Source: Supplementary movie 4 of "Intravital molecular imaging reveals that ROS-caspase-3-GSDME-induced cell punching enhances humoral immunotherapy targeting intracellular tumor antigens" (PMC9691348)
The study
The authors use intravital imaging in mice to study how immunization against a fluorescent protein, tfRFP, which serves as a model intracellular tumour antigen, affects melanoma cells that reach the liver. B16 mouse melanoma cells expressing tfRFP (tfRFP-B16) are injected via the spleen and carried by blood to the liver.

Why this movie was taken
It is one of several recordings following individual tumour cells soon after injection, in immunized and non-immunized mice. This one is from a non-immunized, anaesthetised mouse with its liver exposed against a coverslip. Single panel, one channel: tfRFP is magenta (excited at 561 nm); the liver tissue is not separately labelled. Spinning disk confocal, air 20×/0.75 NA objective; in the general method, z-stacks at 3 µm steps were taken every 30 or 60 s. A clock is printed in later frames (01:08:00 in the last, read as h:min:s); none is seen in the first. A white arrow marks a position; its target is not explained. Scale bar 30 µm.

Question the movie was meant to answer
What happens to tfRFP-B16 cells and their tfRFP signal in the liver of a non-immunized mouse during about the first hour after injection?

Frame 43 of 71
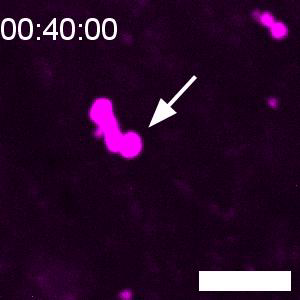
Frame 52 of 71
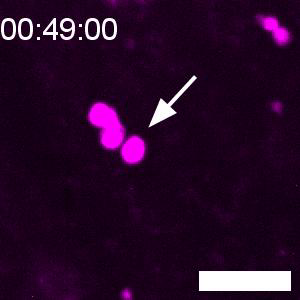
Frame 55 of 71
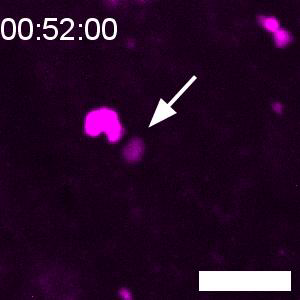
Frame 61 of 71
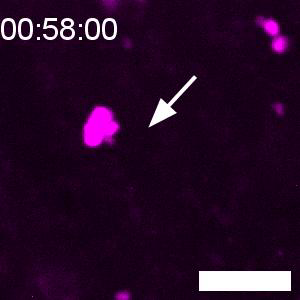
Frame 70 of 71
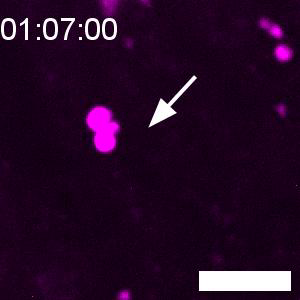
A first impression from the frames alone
One body loses its tfRFP in place within minutes in a mouse with no primed immunity, while its touching neighbour stays saturated. Frames: the body is saturated at 50 min, softer and smaller in bright area at 51, a dim mottled oval in the same place at 52, and almost absent at 54. It does not return through 68 min. No pieces, halo or trail appear, and the neighbour a few micrometres away stays saturated. Established: a soluble cytosolic protein leaves quickly once the membrane is permeable. Inference: rapid membrane permeabilization of a single cell or large fragment, spread over several minutes, which suggests limited pores more than a burst. If tfRFP loss is used as a readout of immune killing, this is an event that does not need priming.

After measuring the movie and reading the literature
Small tumour body loses its red protein
In the liver of one mouse not vaccinated against the red marker, one roughly 7-micrometre tumour body faded to nothing in place over about three minutes while its neighbour stayed bright, which is the event the authors themselves chose to show in their Figure 3E.

First, what could not be tested: the raw z-stack, a membrane or death marker and a second protein are not available, so the cause of this single event is inferred. The count is one body, in one movie, from one mouse.

Melanoma cells carrying the red protein tfRFP lodge in liver vessels of a mouse not immunized against it. At 50 min the leading round body of a small string is bright beside the arrow. At 52 min it is a dim oval in the same place, at 54 min it is at background, and it does not return by 68 min. Mean signal falls 227 (clipped), 214 (partly clipped), 86, 25, 4 in successive minutes. The half-maximum area stays at 304 then 315 pixels while brightness drops 3.7-fold, and the centre moves about 0.6 um. Background and neighbour do not dim, and no pieces or halo appear. The neighbour lets go and rounds up in the same minutes, from 837 to about 680 pixels.

Permeabilization with escape of soluble tfRFP fits best, about 75%. One measurement goes the other way: the edge widens from 3 to 5 pixels. Clipping alone could cause that, but it keeps movement in depth alive at about 17%, and a control body leaving focus was sought and not found. Slow loss leans towards limited pores, without proof. Shear, which the authors suggest, and caspase-driven pores, whose sensor changes in their Fig. 4, are both untested here.

None of four other movies gives a clear repeat. In S3, also non-immunized, inspected bodies shed moving particles; in S2, immunized, a cell breaks into specks and another fades more slowly. S5 and S6 were viewed too sparsely.

The paper already reports the event. Fig. 3E shows the same body at the same times, the movie legend names 'tfRFP disappearance', and the Discussion lists it among three fates in non-immunized mice. That it happens in non-immunized mice is their statement.

What is left is small. The body is 7.1-7.5 um across, between an isolated 11 um body and 3.5-5.4 um particles in S3, and within the particle spread of Fig. 2E. Fig. S6 shows membrane-stained particles, but only in still images. The vanished body might be a fragment that leaked; no inspected S3 particle did this, so the probability is low.

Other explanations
1) Left the imaged depth: about 17%. For: edge distance widened from 3 to 5 px (confounded by clipping); the neighbour moves in the same minute; Methods text read gives no projection rule; no positive control for a body leaving focus was found, since the S3 round cell tried as a control stayed bright. Against: half-maximum area equal at 3.7-fold lower brightness, shift only 0.6 um, no return, stable tissue specks. 2) Engulfed and quenched or removed by an unlabelled phagocyte: about 4%. For: phagocytes invisible. Against: fixed shape and position, minutes. 3) Contents passed to or fused with the neighbour: about 3%. For: contact lost at frame 55; neighbour's intensity is clipped, so a gain could hide. Against: the body fades within its own outline and the neighbour's area falls. 4) Bleaching, display or codec fault: about 1%. Against: only this object changes; median 25-26.

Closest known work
Nearest opened: PMC9691348, the source paper: same body, same times, same description; left as new are only the decay numbers and the body's size. PMC8849286 (opened, passages): B16 cells in lung capillaries, NK killing within hours read by caspase and calcium sensors; also early killing without vaccination, but another organ, an identified killer and another readout. PMC7681101 (not opened, abstract): CTL killing of tumour cells in liver. PMC3513308 (not opened, abstract): shear resistance of cancer cells in vitro. PMC9023195 (not opened, abstract): migrasomes can rupture and release contents; different vesicle.

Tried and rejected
Scan for rapid local loss: found the frame 53-57 event but also 11 other main-movie hits, 28 in S3 and 3 in S2. Most main hits follow jumps of the bodies; inspected S2 and S3 hits were movement, retraction or rearrangement. It gives no event rate. Gaussian fit: widths confounded by the neighbour, replaced by half-maximum area. Focus control: the S3 round cell kept a bright centre (210-221), so it did not provide an out-of-focus case; the edge widening in the main body therefore stays unresolved. Fading in S2 (upper right cell, about 3-12 min) is slower, in an immunized mouse and not separable from focus change; not counted. Decay constants from clipped frames not used.

